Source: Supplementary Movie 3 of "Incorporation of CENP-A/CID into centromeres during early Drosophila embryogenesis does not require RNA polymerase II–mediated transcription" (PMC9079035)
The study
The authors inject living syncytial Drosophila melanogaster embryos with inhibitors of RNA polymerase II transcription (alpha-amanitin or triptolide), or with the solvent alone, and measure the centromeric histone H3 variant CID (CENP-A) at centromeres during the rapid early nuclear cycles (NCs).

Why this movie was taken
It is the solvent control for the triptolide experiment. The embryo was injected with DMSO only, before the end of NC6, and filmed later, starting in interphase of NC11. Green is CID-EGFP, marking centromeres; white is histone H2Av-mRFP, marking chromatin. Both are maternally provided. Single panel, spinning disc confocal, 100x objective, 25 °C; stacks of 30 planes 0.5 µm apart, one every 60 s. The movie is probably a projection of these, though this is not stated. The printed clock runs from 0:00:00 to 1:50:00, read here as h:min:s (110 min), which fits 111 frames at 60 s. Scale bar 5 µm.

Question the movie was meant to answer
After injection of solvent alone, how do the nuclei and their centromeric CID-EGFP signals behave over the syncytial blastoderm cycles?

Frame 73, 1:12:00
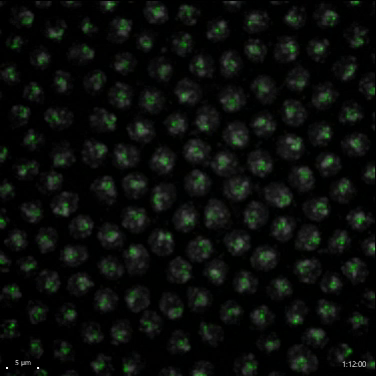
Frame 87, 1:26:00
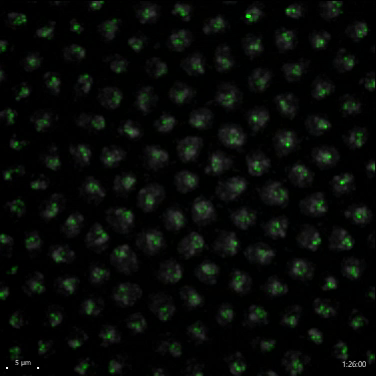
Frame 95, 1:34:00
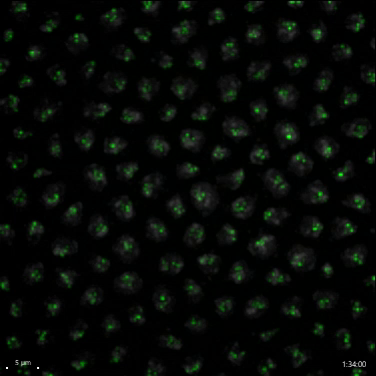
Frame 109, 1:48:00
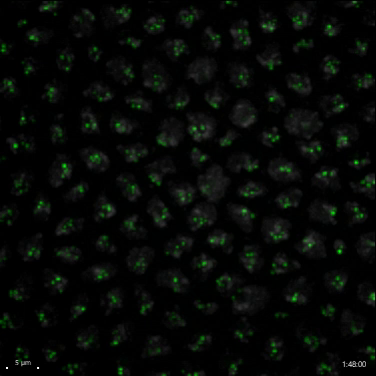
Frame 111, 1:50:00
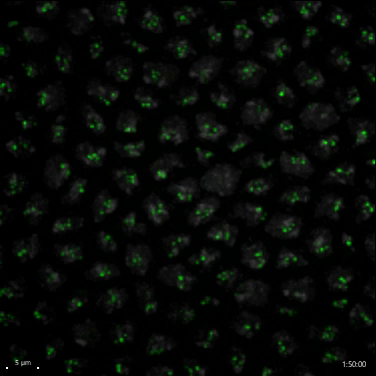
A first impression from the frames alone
A nucleus with one persistently dominant CID focus for about 17 minutes loses it within 3 minutes as it swells. Seen: followed by position through the sampled frames, this nucleus holds one focus clearly brighter than its other CID from 1:26 to 1:43. At 1:46 a swollen, pale nucleus without that focus occupies the same place. The neighbour with a dominant focus keeps it and does not swell. Inference: the brightest focus should be the last to drop below visibility, so its abrupt loss argues against gradual dimming and for rapid movement out of depth, dispersal of clustered centromeres, or removal. The long-lived focus may itself be a tight cluster of several centromeres, or one centromere with extra CID.

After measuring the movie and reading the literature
Bright centromere spot probably slips out of focus
In a control fly embryo about to gastrulate, one nucleus loses its brightest centromere spot in about three minutes; in the companion control movie 5 of 6 nuclei that went dark lit up again, so the spot most likely left the imaged depth, though this nucleus was never seen to recover.

What cannot be shown comes first: the z-stack of this nucleus is not available, and the movie ends 4-5 min after the loss without recovery. The cause is therefore inferred from the other control.

The observation holds. One nucleus carries one of the brightest CID foci in the field (peak 123-166 over frames 87-104; median 63) and is followed every minute with no replacement. The peak falls 154, 116, 61, 23 over frames 104-107 and stays low. Two corrections: much of the widening came earlier (347 to 544 px by frame 103, then 723-785), and the whole CID cluster goes, leaving a diffuse trace. It is not alone: nuclei with peak below 25 rise from 0 to 13 of 101, although a strict tracker flags only 1 of 71, a different nucleus, with no recovery.

The buffer control, at a similar age, tells what this most likely is. By a rule applied to every clean track, 6 of 23 nuclei lost CID and 5 of the 6 regained it; the sixth lights up in the next frames. One goes 107, 21, 24, 109 in consecutive minutes. Centromeres would hardly be stripped and rebuilt so fast. Some dark nuclei there are wide and pale like ours, and as the tissue turns on its side CID lies at one end of the nuclei. If that end leaves the imaged planes, CID vanishes and the body remains. The authors set the stack once and discarded embryos whose CID drifted out along z.

Three measurements go against this. H2Av texture falls in the target (CV 0.53-0.60 to 0.34-0.42) but not in the buffer losers. The main movie has the deeper stack. And in the M13 prophase summed green falls about threefold with the nuclei still in view, so dispersal can mimic part of the loss. Prophase remains the main rival, but there H2Av brightens and its contrast rises; here neither happens, and no condensation follows.

The paper does not discuss this. Fig. 2a ends before the event; Fig. 1a buffer panels show similar pale nuclei with blurred CID, unremarked. A mosaic of constricted and unconstricted cells at this stage is known. The first reader's "out of depth" option is the most likely; dispersal is possible and removal unlikely. The dominance of the focus plays no part. Applied to this one nucleus and 6 buffer losers only, it is a warning about measuring CID per nucleus this late, not new biology.

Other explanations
(1) Prophase of mitosis 14, 0.12. For: in M13 prophase the median peak falls 43 to 15 over frames 52-56 and summed green 4150 to 1340, almost as fast as here; mitotic cells round up. Against: there H2Av mean goes from 20 (frame 45) to 27-33 and CV from 0.45 to 0.58, whereas the target keeps its mean and its CV falls; no condensation by the end; about 46 min into NC14 is early for domain mitoses (established knowledge). A longer movie would settle it; none exists. (2) Declustering without mitosis, 0.08. For: diffuse residue, and contrast clipping can hide dispersed CID (threefold fall in M13). Against: the fall here is about sixfold; single foci in buffer lookalikes vanish and return within 2-3 min. (3) CID removal, 0.01: reversibility in the buffer embryo speaks against it; not directly tested in this nucleus. (4) Another nucleus moved in, <0.01: continuous view. (5) Bleaching or display change, <0.01: neighbours keep signal (peaks 69-106).

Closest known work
Nearest opened: PMC8284804 (passages): in early ventral furrow formation scattered cells constrict while others stay unconstricted or stretch. Same: a mosaic of neighbours at this stage. Differs: cell apices, not nuclei or centromeres. PMC9079035 (source, passages): same reporter, states the z-range limit, does not discuss late NC14. PMC7054018 (passages): gastrulation review; its list cites Gelbart et al. 2012 on nucleus movement during tissue morphogenesis, which I did not open. PMC3325263 opened, no match for nuclei. PMC6382350 opened, chromocentres, no depth effect. PMC9081377 and PMC5374399 seen in search only. What is left as new: only that CID signal of single nuclei can drop out reversibly in projections at the start of gastrulation, a caution about measurement and not new biology.

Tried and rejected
Automatic masks fail on the target from frame 106. The loose tracker linked 87 of 112 nuclei and flagged 8 losers, some marginal or at the edge; one (start (89,70)) dips below 25 and returns, but may be a tracking error. The strict tracker keeps 23 of 90 nuclei in the buffer movie and 82 of 118 here; some buffer traces flicker, so neighbour swaps within them cannot be fully excluded. Losers were not selected for dominance: their starting peaks were 45-96 against a median of 63, so nothing is special about the dominant focus. First hand coordinates for buffer frames 90-93 were wrong and replaced (a check versus 13); A's track still fails at the end. The expected fall in H2Av CV in buffer losers was not found. Triptolide low-CID nuclei were not used as a negative control.

